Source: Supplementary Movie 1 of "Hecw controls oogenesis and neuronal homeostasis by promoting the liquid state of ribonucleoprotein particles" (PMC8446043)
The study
The authors study Hecw, a Drosophila ubiquitin ligase of the NEDD4 family, by making catalytically inactive and knockout flies and examining ovaries and neurons. One part looks at ribonucleoprotein (RNP) granules in the germline of developing egg chambers.

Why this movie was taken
It is the wild-type control, to be compared with a matching movie of Hecw knockout egg chambers. Ovaries of 3-day-old females were dissected, mounted in halocarbon oil and filmed live on a spinning-disk confocal microscope (40x oil objective, 488 nm laser). The only marker is Me31B::GFP, a GFP-tagged RNP marker protein; although it is GFP, the signal is displayed in red. There is one panel, with black borders around the image. The methods give one frame every 10 s for at most 30 min, but no clock or scale bar is seen in the frames checked, and it is not certain that each video frame equals one 10 s step.

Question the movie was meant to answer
What do Me31B::GFP-marked RNPs look like in a living wild-type egg chamber, and how, if at all, do their position, shape and size change over time?

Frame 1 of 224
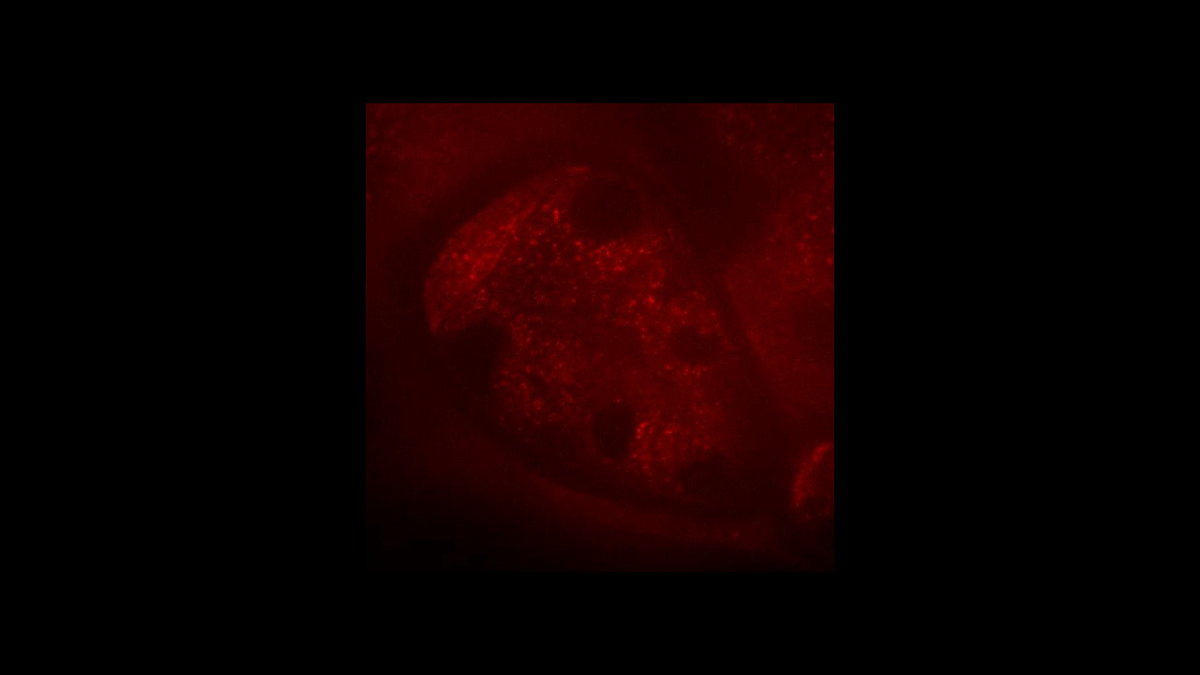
The egg chamber is a germline cyst of fifteen nurse cells and one oocyte, joined by ring canals and wrapped in somatic follicle cells. From other work, nurse cells make maternal mRNAs, package them with proteins as they leave the nucleus, and send them to the oocyte, partly by dynein on microtubules. Me31B, a DDX6-family RNA helicase, joins these RNPs and helps keep their mRNAs untranslated until needed. Such granules behave as condensates that exchange components, fuse and split, so their size and shape reflect a running balance. This control asks what that balance looks like when the ubiquitin ligase Hecw is present.

At the start, the nurse cells already hold many small, separate Me31B granules, some in short clusters, over a weaker diffuse pool in the cytoplasm. The large, rounded spaces without Me31B are probably nurse-cell nuclei; granules crowd beside several of them, as expected if RNPs assemble or mature near sites of mRNA export. The brighter crescent at one end, behind a sharp boundary, is probably the oocyte, enriched in Me31B through delivery from the nurse cells. The surrounding follicle layer carries little signal. One frame cannot show whether any granule is moving, fusing or anchored.

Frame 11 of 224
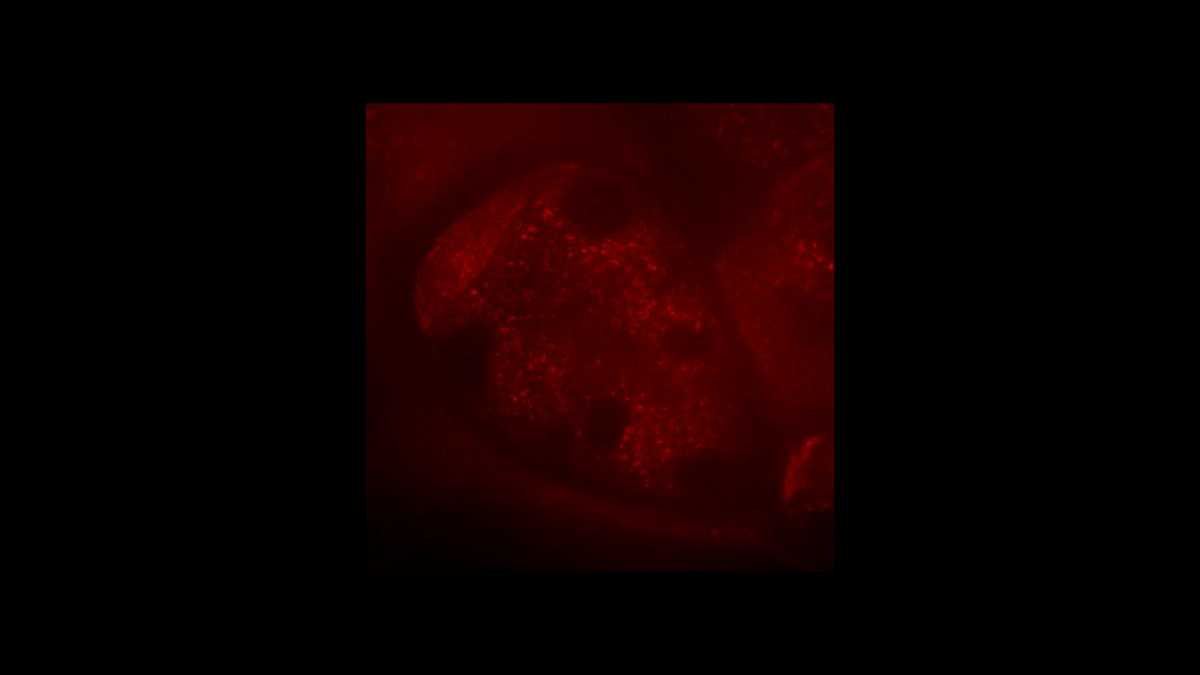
The nurse cells keep reshuffling their Me31B granules while the regional layout holds. Allowing for a drift of the whole chamber, the granule-free spaces stay in place relative to one another, which supports reading them as nuclei, and the cytoplasm beside them stays granule-rich. Within those regions the local pattern changes between nearby frames: the compact cluster beside the lower nucleus scatters early, a new bright spot gathers at that nucleus's upper corner and disperses by the end, and granules along the upper nucleus line up in a short row that later loosens. One bright body between the oocyte and the upper nucleus instead keeps its place throughout, so mobility is uneven. Most granules are therefore probably not rigidly anchored; cytoplasmic flow, microtubule motors and diffusion could all move them. Most change too much between frames for me to claim fusion, splitting or directed travel.

In the presumed oocyte, distinct granules become fewer and the signal more diffuse. They may have moved away or released Me31B, but a small focus shift accompanying the drift could do the same. Nurse-cell granules remain small and separate, with no sustained coarsening so far.

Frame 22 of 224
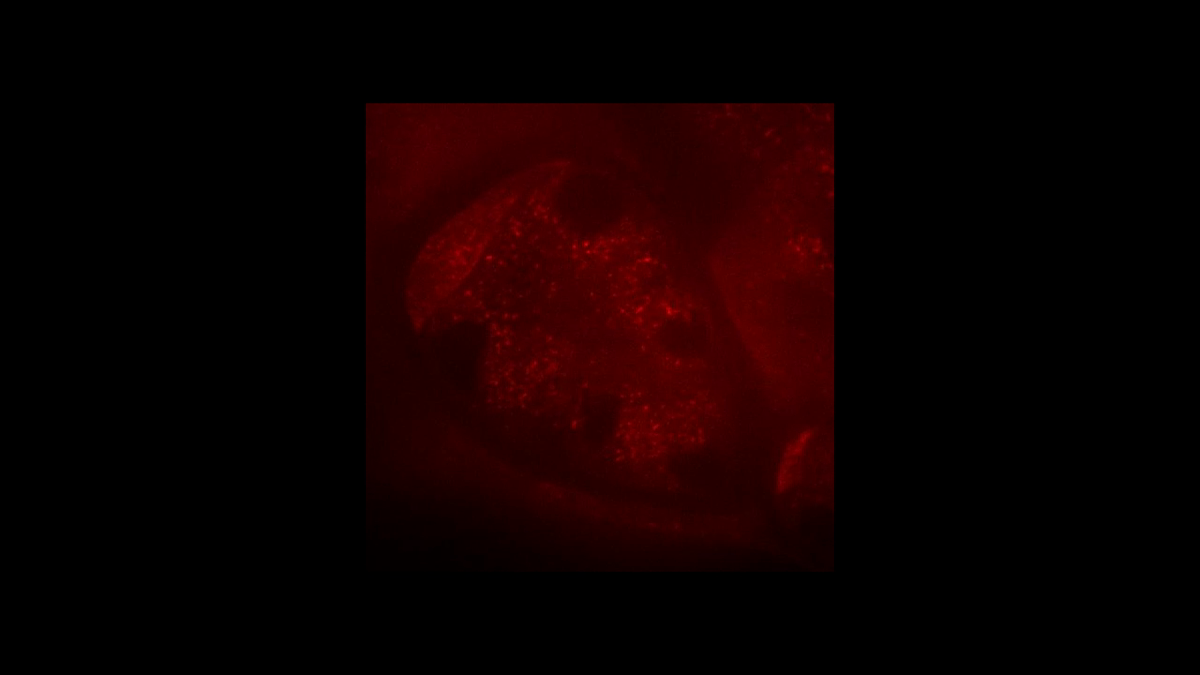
The nurse cells hold their Me31B granules in a loose steady state, with some clusters outlasting the general shuffling. Above the small nucleus on the side away from the oocyte, a compact, elongated cluster is present almost from the start of the interval and stays there, brightening as its outline changes from streak to kinked chain to knot. The bright body between the oocyte and the upper nucleus, by contrast, fades within the first few frames. Beside the nucleus nearest the oocyte, another group gathers, then spreads out again. Granules that touch without rounding up into one large body are probably joined by weak, reversible contacts or held by the local cytoskeleton, though fusion below this resolution is possible.

In the nurse-cell cytoplasm bordering the oocyte, granules become more distinct and separate. This could be real condensation, but the lower nucleus also changes outline, so a shift in focal plane is as likely. The oocyte shows only a few puncta over its diffuse pool and does not regain the graininess it had at the outset. I see no granule crossing into the oocyte, and no overall coarsening.

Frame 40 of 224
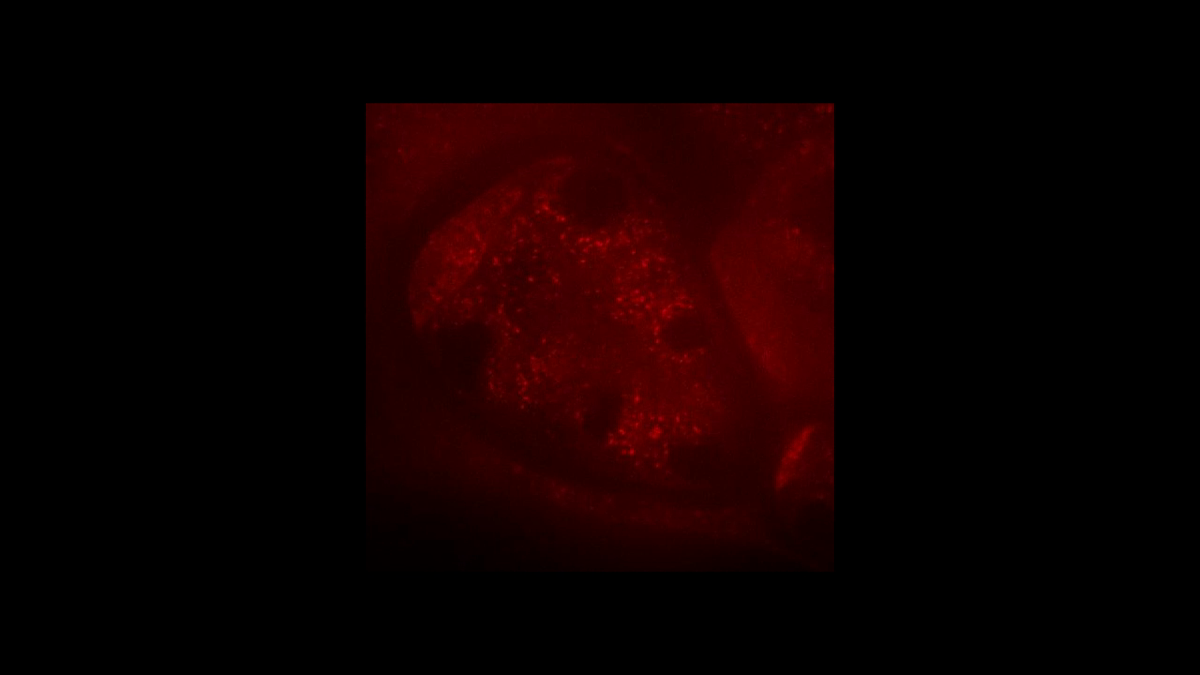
The nurse cells reshape one long-lived Me31B cluster while building a perinuclear arrangement nearby. Above the small nucleus away from the oocyte, the former streak rounds into a compact spot within the first few frames and stays round for about ten more. It then dims and opens into a lobed, curved group at the same site, which is still there at the end. The cluster is therefore neither dispersed nor settled into one smooth drop. A sticky condensate could relax this way: in mature oocytes, elongated Me31B bodies slowly round up (PMC8555633). Packed granules turning in depth could look alike. From about midway, granules gather on that nucleus's oocyte-facing side and remain until the end of the interval, and others line the upper nucleus in a chain. They may have relocated, or new RNPs may have condensed there from the diffuse pool; I cannot trace individual granules to decide.

Beside the lower nucleus, a bright granule that had held its place fades, while granules on the opposite side become fewer, larger and brighter. Local coalescence could explain this, but the nucleus also blurs, so a focus shift remains possible. The oocyte's puncta dim and return again, with no net enrichment. Across the chamber, granules stay small.

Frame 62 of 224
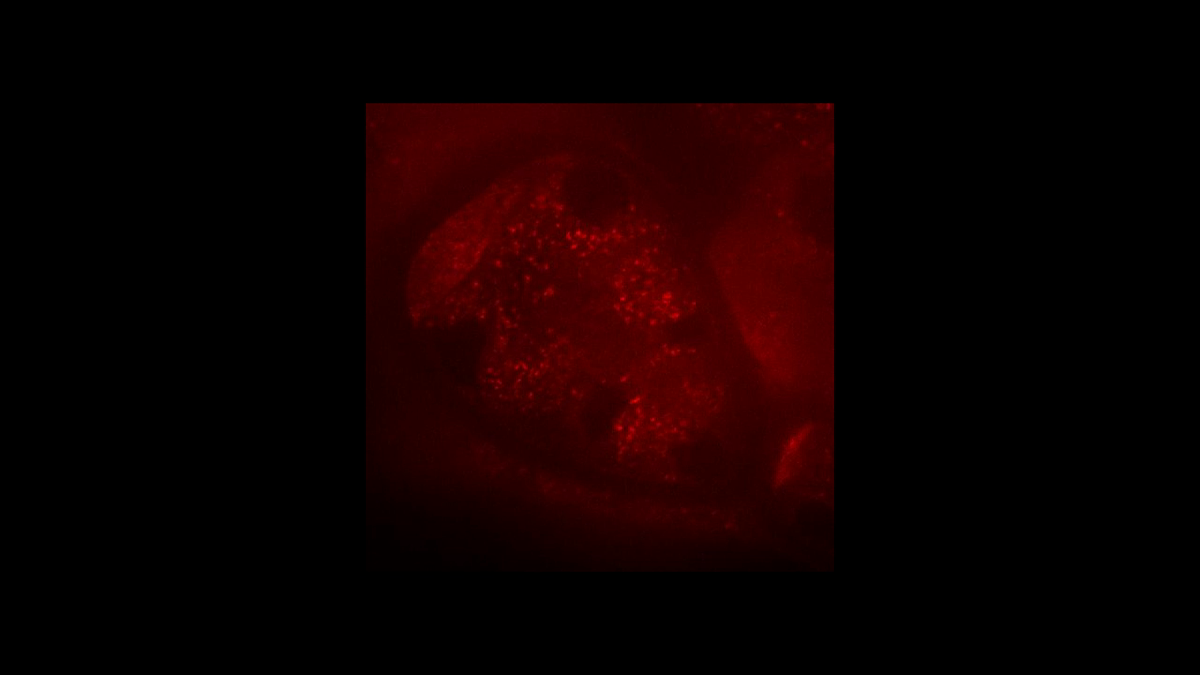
The nurse cells appear to hold some Me31B granules in place while remodelling others. In the cytoplasm facing the oocyte, a bright, isolated granule stays almost stationary throughout, shifting by less than its own width, while a looser group beside it shifts slightly and becomes compact. Mobility is therefore uneven, perhaps because some RNPs are tethered or sit in quieter, crowded cytoplasm.

Around the small nucleus away from the oocyte, the perinuclear chain draws into a short, bright streak, shrinks to one or two spots, then disappears. That resembles reversible clustering, possibly with brief fusion, but the nucleus is also less distinct at the end, so movement out of focus may explain the loss. Granules meanwhile line the lower nucleus's edge and form an elongated body there, suggesting contacts between granules or alignment along cytoskeleton.

Above the small nucleus, some granules end larger and brighter, but most across the chamber remain small and separate. The oocyte stays mostly diffuse, without visible granule entry.

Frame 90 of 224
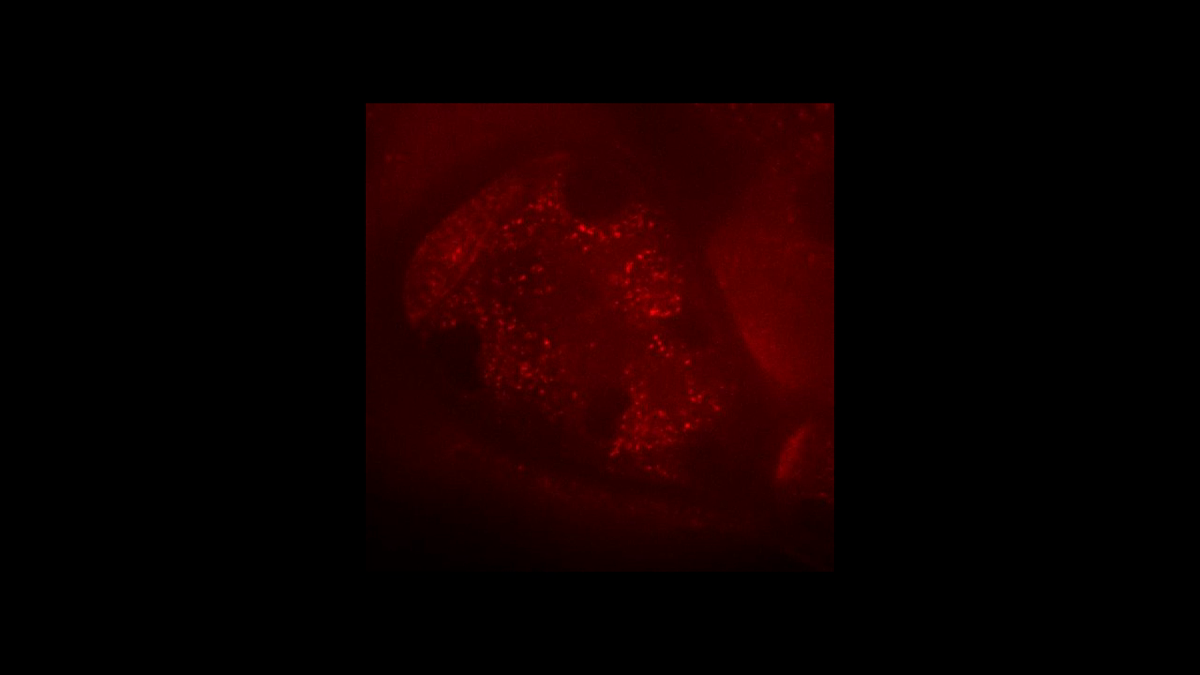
The nurse cells keep assembling and dismantling local Me31B clusters while some granules persist. On the lower nucleus's edge, the elongated body shortens to a spot, reforms as a streak and then breaks into small puncta, as another elongated cluster gathers farther along the same edge. This strengthens the case for reversible contacts over permanent fusion, although RNPs moving through the focal plane could contribute.

At the upper nucleus's corner facing the oocyte, one bright, round granule holds its place nearly throughout; a second comes up against it late and they remain distinguishable, so contact need not end in merging. On the oocyte-facing side of the lower nucleus, another bright granule stays nearly stationary through the second half of the interval, again suggesting tethering or crowding. Beside the small nucleus, a loose row draws into a compact group whose members remain separate, while granules above it settle into an arc.

In the cytoplasm farthest from the oocyte, diffuse signal gives way to larger, distinct puncta. Across the nurse cells the brightest granules also gain signal over the steady diffuse pool, hinting at slow enrichment, though focus may contribute. The oocyte's puncta sharpen again, without visible granule entry.

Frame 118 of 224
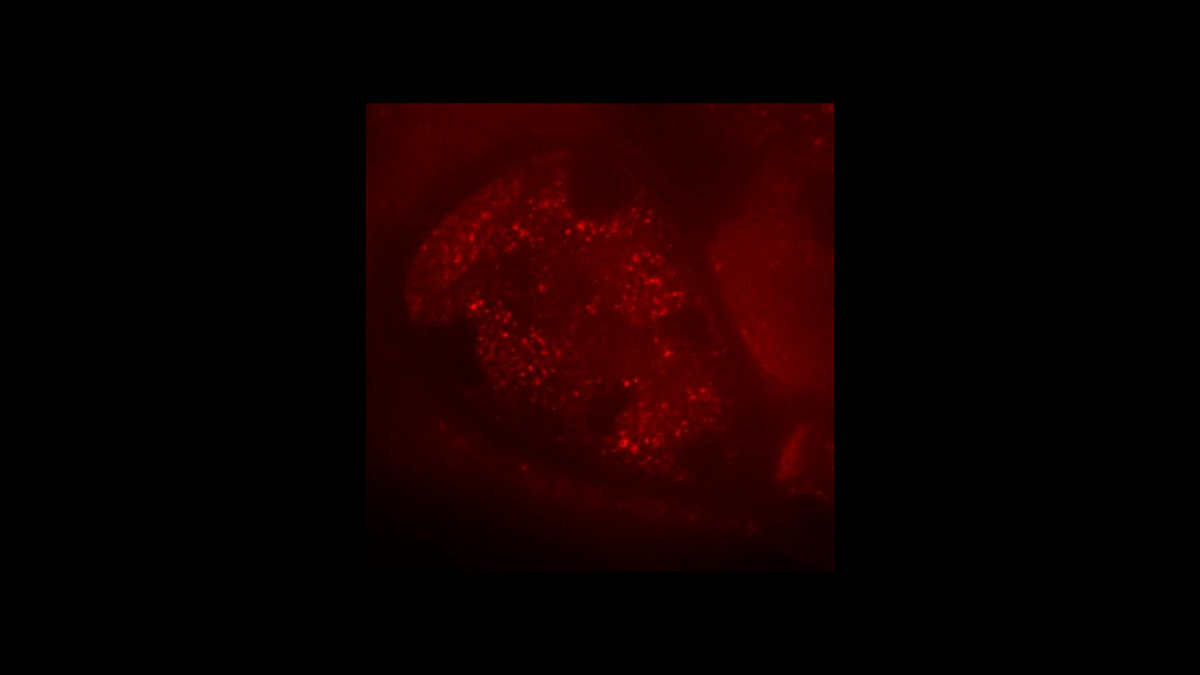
The presumed oocyte builds and then takes apart a large Me31B body, while the nurse cells go on remodelling their granules. A patch near the oocyte's centre brightens over several frames into one compact body, lengthens into a rod parallel to the oocyte's long axis and shifts along that axis. It then stretches into a beaded chain and is gone by the end, leaving dispersed puncta. Gathering by cytoplasmic flow or along cytoskeleton, followed by pulling apart, would fit, and the body was evidently not a stably fused drop. The oocyte's boundary with the nurse cells also blurs late, so a focus shift may help it vanish; granule transfer is not visible.

Next to the nucleus nearest the oocyte, small, faint granules form many short, roughly parallel streaks and return to brighter, mostly separate puncta. The streaks last about five frames, so blur during a single exposure is a poor explanation; local flow or alignment along cytoskeleton is likelier. Beside the small nucleus, the compact group loosens and fades, then a single bright granule appears nearby and persists; the faint phase hides whether it coalesced or entered the plane. Larger, brighter bodies also persist along the lower nucleus's far edge, suggesting local growth or tight clustering.

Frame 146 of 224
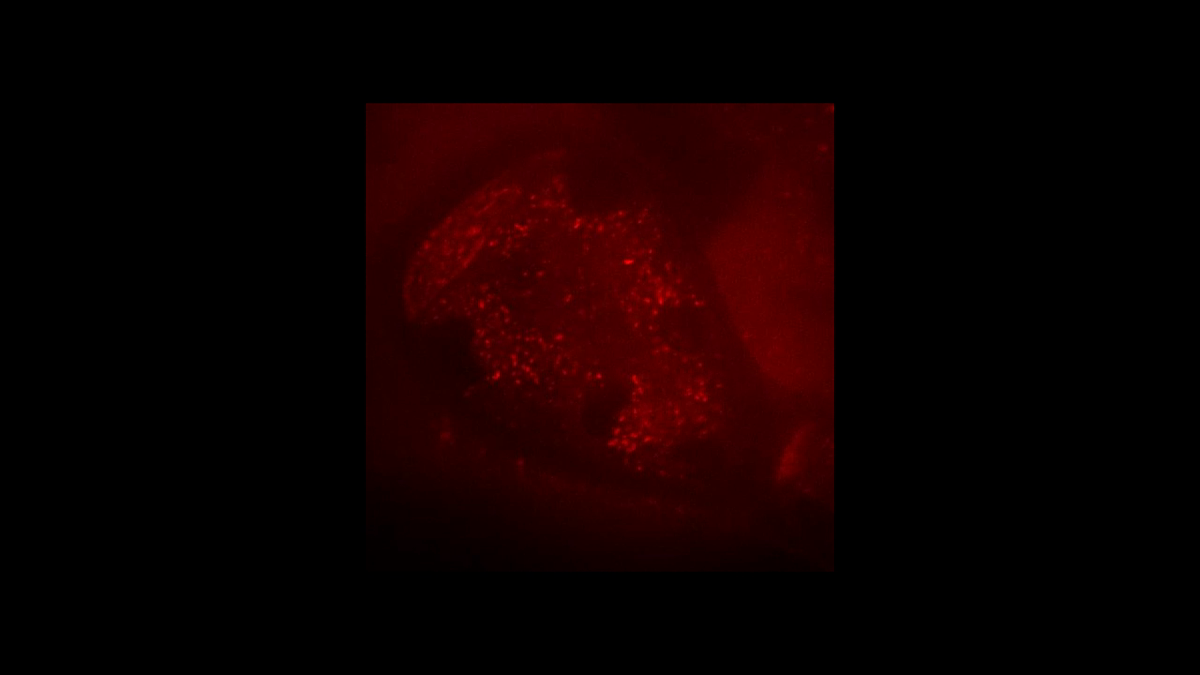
The nurse cells keep exchanging loose and compact Me31B arrangements, while the presumed oocyte becomes more ordered. Oocyte puncta give way to longer streaks parallel to its long axis, including one along the nurse-cell-facing edge, which strengthen over the second half of the interval and remain at the end. Because they build over several frames, brief motion blur is a poor explanation; cytoplasmic flow or association with cortical cytoskeleton is more likely, though a new focal plane along that edge could also reveal them.

Above the small nucleus, granules form short, bright rods, then mostly return to puncta, leaving one compact rod. A stacked cluster on the lower nucleus's edge likewise resolves into a beaded row. In the sparse central cytoplasm, faint spots draw together over a few frames into a curved rod, which a frame later is a compact granule that remains to the end. A faint small spot already lay beside the rod, so splitting need not be invoked; rounding of a liquid-like body or a tilt in depth fits better. Granules bordering the oocyte stay separate, although the bright, long-lasting cluster there disperses or leaves the plane. Clustering here adds no lasting large bodies.

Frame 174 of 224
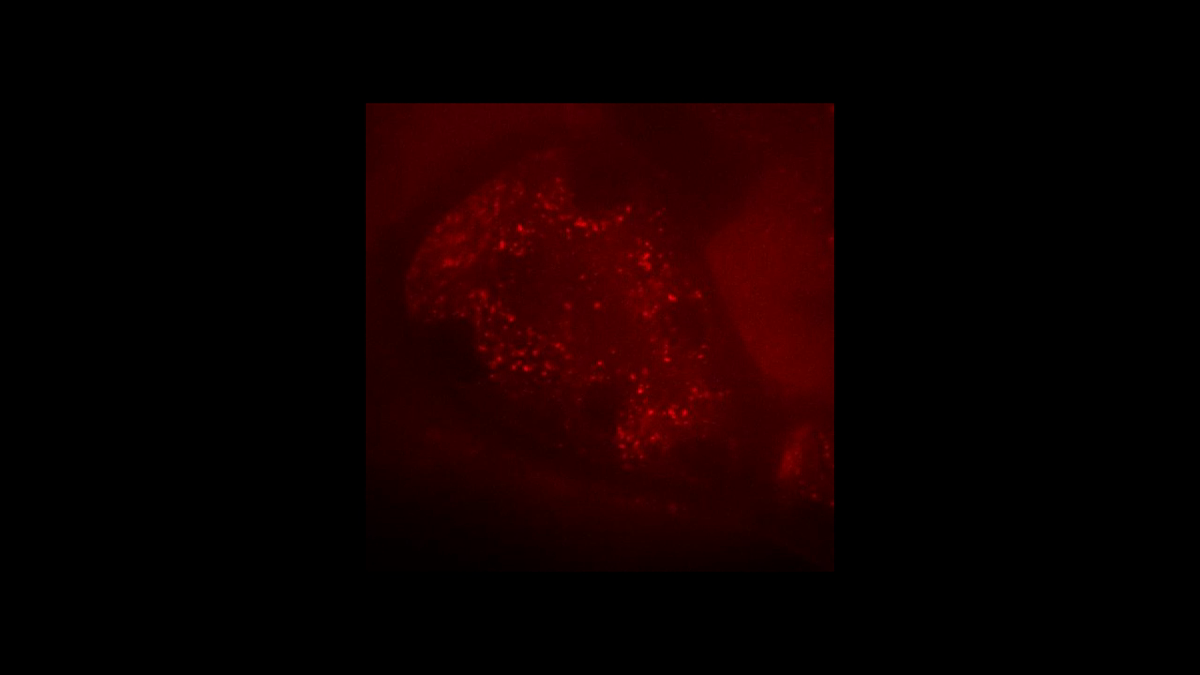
The nurse cells let some Me31B granules sit near one another without merging, while a compact body elsewhere opens into parts. In the sparse central cytoplasm, a faint spot beside an existing granule brightens, and the brightened granule then shifts away, widening the gap. The older granule stays nearly still for most of the interval, so crowding is not needed to hold one in place; quiet cytoplasm or tethering may suffice. The newcomer peaks while its neighbour keeps its brightness, and the neighbour dims only later, so exchange between them is not supported; movement in depth could explain both changes.

Above the small nucleus, the compact rod becomes a lobed clump, then several distinct puncta, favouring a reversible cluster over complete fusion. Granules between the oocyte and the adjacent granule-poor space become larger and brighter, perhaps by local clustering.

The oocyte's streaks fade into a patchier pattern, so their order was not lasting. Its boundary and the lower nucleus also blur, making a focus shift likely; no granule transfer is visible.

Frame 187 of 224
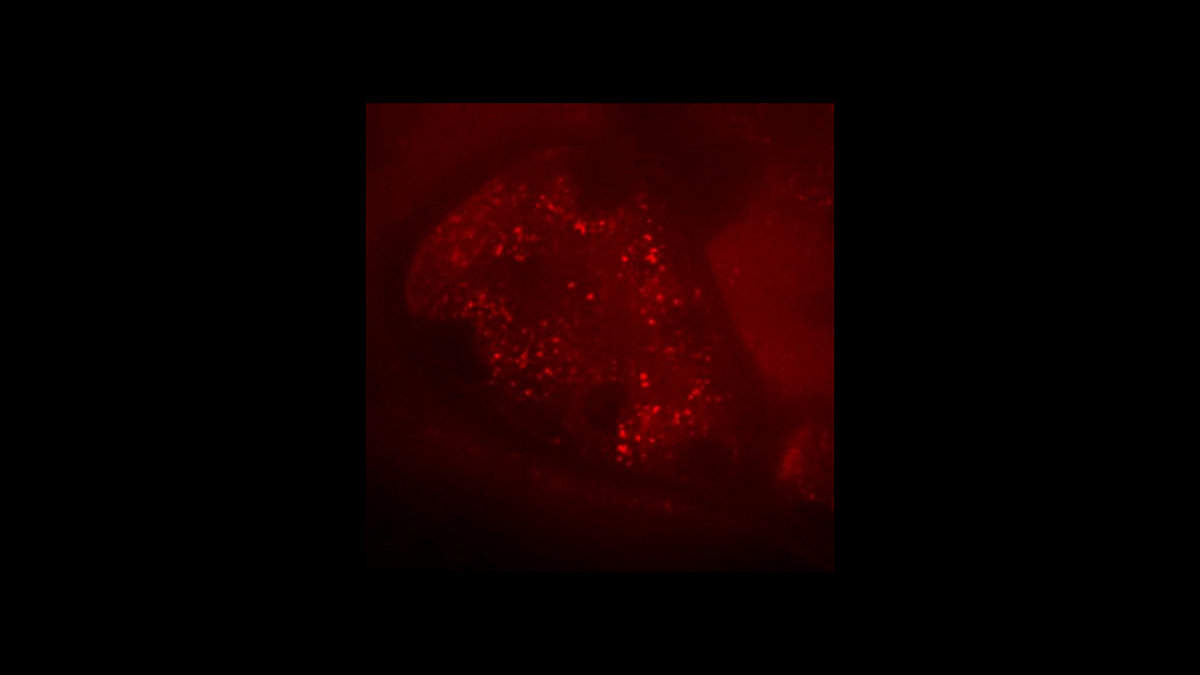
The nurse cells' sparse central cytoplasm shows that Me31B granules can move in bouts and come close without merging. Early on, the neighbouring pair shifts relative to the nearby lower nucleus, by different amounts, and the gap narrows. Both then stay almost still for the rest of the interval, still separate. This weakens my earlier suggestion of lasting tethering there: a brief local flow, or transient motor engagement followed by release, fits better, though neither is shown. In nurse cells, dynein at the cortex can slide microtubules and carry cytoplasm with them (PMC8896832).

At the lower nucleus's edge, small granules line up, one side gathers into an elongated body, and this resolves into two bright spots, again favouring contact over full fusion. Along the same nucleus's far edge, several dim puncta give way within a few frames to one much brighter clump that persists to the end. Local coalescence or tight packing fits that abrupt gain, though the nucleus also sharpens, so a focus shift may contribute. The oocyte keeps its patchy, blurred pattern, without visible granule entry, and most nurse-cell granules stay small.

